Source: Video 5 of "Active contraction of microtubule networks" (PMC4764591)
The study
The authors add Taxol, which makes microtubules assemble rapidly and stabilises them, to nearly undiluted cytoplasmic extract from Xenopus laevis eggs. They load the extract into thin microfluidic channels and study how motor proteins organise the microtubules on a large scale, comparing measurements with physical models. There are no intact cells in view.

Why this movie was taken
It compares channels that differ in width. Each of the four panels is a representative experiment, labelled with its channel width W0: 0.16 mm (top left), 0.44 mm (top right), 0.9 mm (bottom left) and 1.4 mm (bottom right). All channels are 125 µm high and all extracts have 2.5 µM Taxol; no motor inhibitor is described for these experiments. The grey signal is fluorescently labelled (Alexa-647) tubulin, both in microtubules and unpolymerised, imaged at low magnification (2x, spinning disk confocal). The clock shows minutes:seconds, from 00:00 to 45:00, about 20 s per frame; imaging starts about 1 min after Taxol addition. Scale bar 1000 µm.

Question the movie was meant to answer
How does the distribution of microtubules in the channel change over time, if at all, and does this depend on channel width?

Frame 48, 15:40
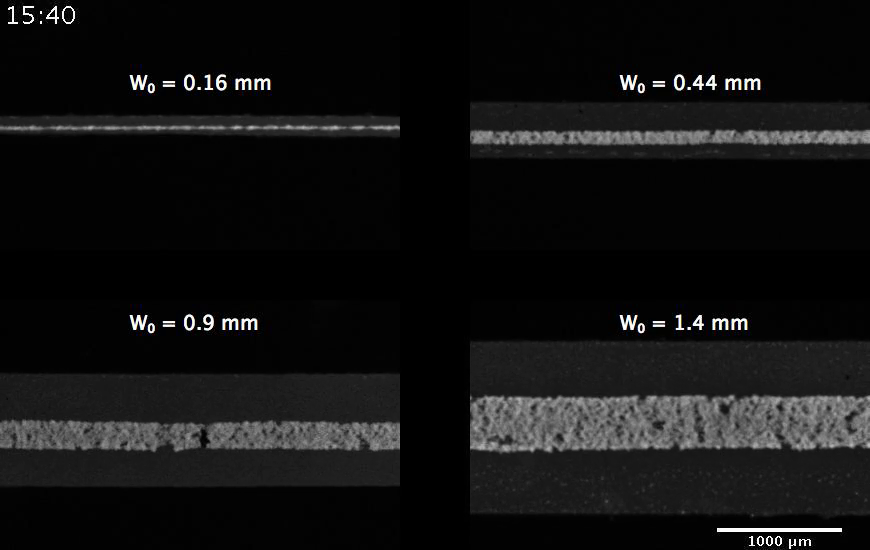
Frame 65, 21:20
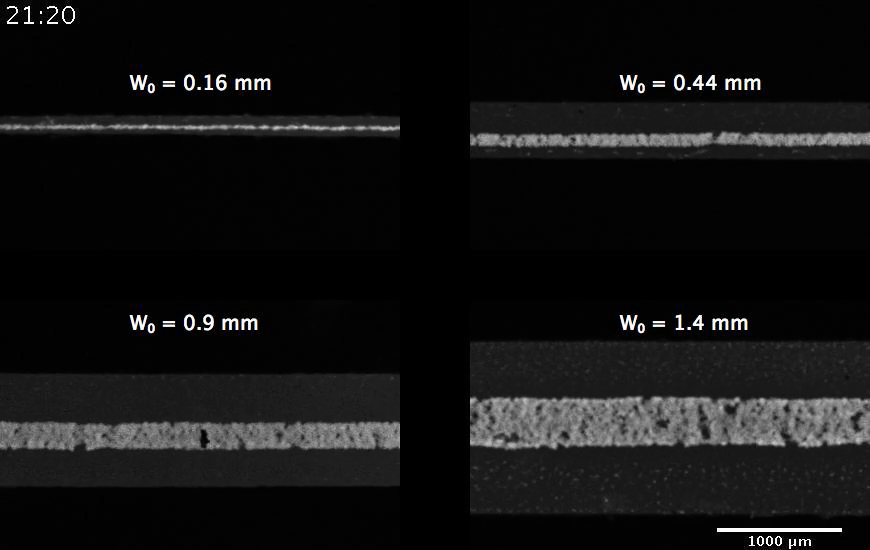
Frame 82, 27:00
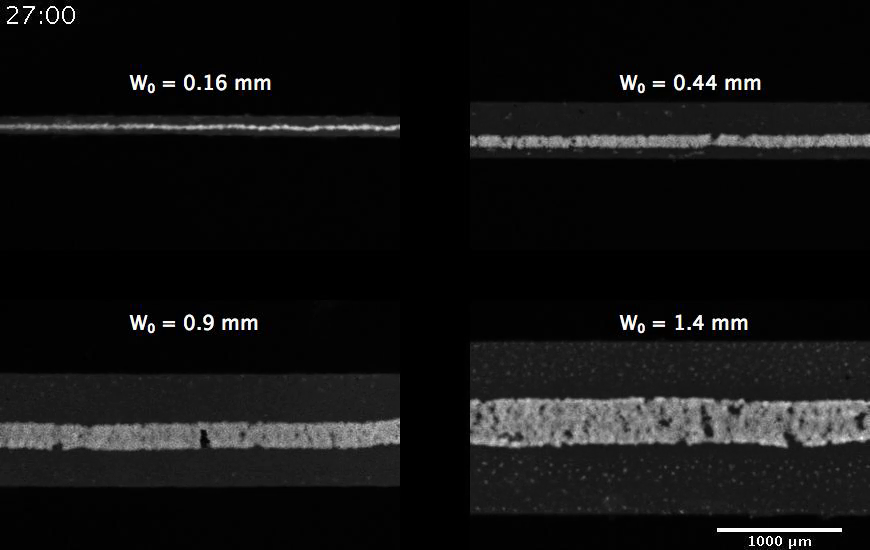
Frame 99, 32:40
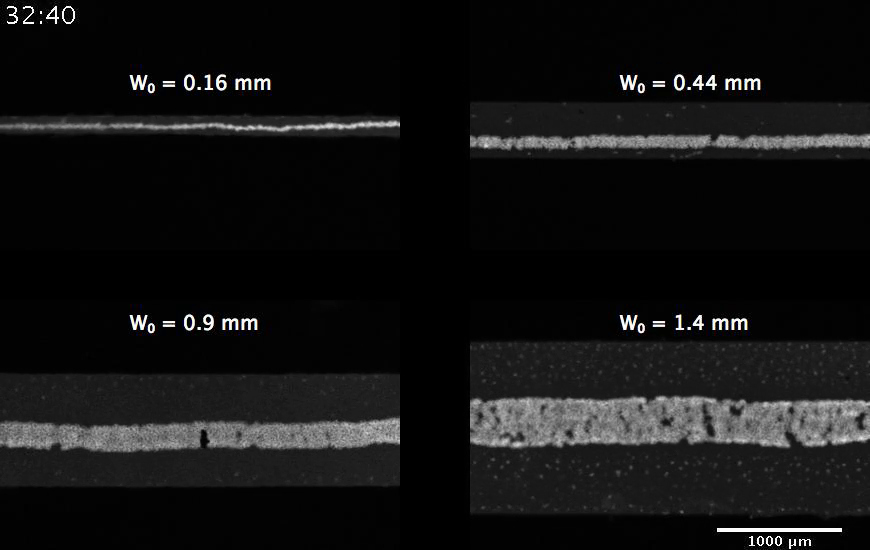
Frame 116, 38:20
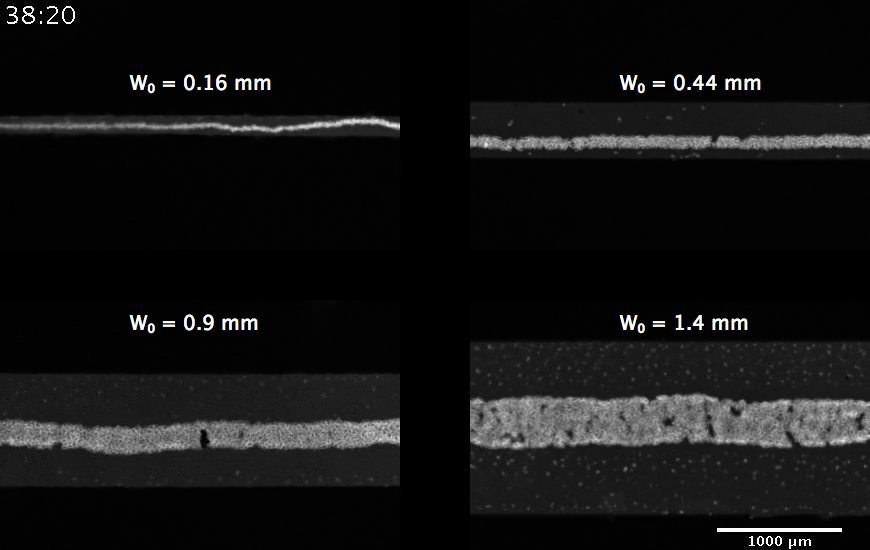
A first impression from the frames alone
A second population of small tubulin-bright specks appears in the vacated cytosol and coarsens. Frames: the cytosol looks smooth just after the network leaves. Many discrete specks then appear, and later they become fewer, brighter and well separated. Inference: the cytosol left behind may still nucleate Taxol microtubules, which motors gather into small asters too sparse to link across the channel. The same extract would then show two outcomes, a connected contracting network and isolated clusters, divided by a connectivity threshold. Tubulin aggregates or slow settling into the focal plane are alternatives.

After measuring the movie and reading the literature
Late bright specks form in cleared frog-egg extract
After a frog-egg-extract microtubule network has shrunk to the middle of its channel, the seemingly empty fluid it left behind slowly fills with small tubulin-bright specks that brighten and sometimes appear to fuse, but the movies cannot show whether they are small star-shaped microtubule clusters or drug-related aggregates.

No available movie tests what these specks are: none lacks Taxol, blocks dynein, or shows them at high magnification. The identity and cause below are therefore guesses; the appearance is not.

When Taxol is added to frog egg extract, microtubules form a network that draws itself to the channel centre within minutes, leaving fluid that looks smooth. That fluid then fills with discrete tubulin-bright specks. This happens in 4 of 4 independent recordings where the fluid can be resolved: the 1.4, 0.9 and 0.44 mm channels and Video 4. Video 3 is the same recording as the 1.4 mm panel and is not counted again. In the 1.4 mm channel the two gaps hold 12 specks at frame 16 and 242 at frame 61, with early dark-spot controls near zero.

The second half of the claim needs narrowing. Specks brighten two- to three-fold, but the total falls only about 10% from its peak, and bright specks never become fewer. Near the bottom wall numbers drop 35%, partly because specks drift inward. Fusion is likely: most tracks that end do so beside a neighbour, which then brightens.

The mean brightness of the fluid is nearly flat while the haze between specks falls, which suggests local gathering of material already there rather than settling into view. Against a strong motor pull, neighbours in the top gap show no net approach; a synthetic test shows that about 1 um/min would be detected, although the method is biased at zero. Specks also come later beside the network than near the walls, even allowing for when each strip was cleared, and Video 4 strips cleared late catch up only partly. Depletion by the network is possible but untested.

Small asters are the best guess because this extract makes isolated asters that fuse. Tubulin-coated Taxol crystals remain a serious rival: in buffer they form above about 0.9 uM within 15 minutes, and the dose here is 2.5 uM. The proposed connectivity threshold is untested.

In the parts I read, the source paper reports isolated asters in 'some regions' but not this late population. Its image panels end by 10 minutes and its longer plots follow only the network. Its methods treat outside signal as uniform monomer, reasonable at the few-minute time used. Purified motor mixtures already show asters at low density, contraction at higher density, and dependence on history. What is left as new is the place and time: a real, unremarked detail of moderate interest.

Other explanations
1) Tubulin-coated Taxol crystals or other tubulin aggregates, about 30%. For: Foss 2008 saw crystal asters in buffer above about 0.9 uM Taxol within 15 min or less; here 2.5 uM Taxol and specks over about 5-20 min; signal moving from haze to specks and absence of mutual attraction fit equally well. Against (inference only): near-undiluted extract should bind much of the Taxol; needle crystals would not obviously fuse. Not excluded.
2) Fragments shed by the network or left at walls, about 15% as the main source. For: streaks that break into specks in the 0.44 mm panel and Video 4. Against in the 1.4 mm channel: smooth cytosol at frame 15 and a speck-poor strip beside the network.
3) Settling or focus change, about 5%. Against: background falls while the mean is flat, and onset is spread over place and time. No z-stack exists.
4) Noise, compression or display scaling: excluded by dark-spot controls, tracks lasting tens of frames and repeats in a separately encoded file and an independent movie.

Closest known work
Nearest opened: PMC4764591 (source): isolated asters and coalescence, same extract and Taxol dose. Left as new: place and time, i.e. cytosol already cleared by contraction, over 5-45 min, beside a contracted network. PMC9835929 (opened, passages; purified kinesin-4): lowest tubulin gives localized asters, more gives global contraction, and sedimented asters do not contract though dense enough, so history matters. This already covers the 'two outcomes by density' idea; no second population behind a contracted gel in the passages read. PMC2194920 (opened, passages): Taxol crystals mimic asters; the main rival. PMC4764552 (opened, passages; Insight on the source): asters then contraction, no late specks. Not opened: Verde 1991 (known via citations); Torisawa 2016 and Foster 2017 (memory leads; searches did not return them).

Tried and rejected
Rejected: noise/compression; Video 3 as a replicate; bottom-gap numbers of a check (dark wall inside the mask, redone). Narrowed: 'fewer'. Against my reading: no pair attraction in the top gap and its control biased at zero; a constant lag after clearance, which I had favoured, is contradicted by longer lags beside the network and by the incomplete catch-up in Video 4; top and bottom gaps of one channel differ in onset by several minutes, unexplained; late dark-spot counts are high; flow blurs the clearance maps; mass balance cannot separate new assembly plus bleaching from pure redistribution. Width dependence not claimed: one recording per width.

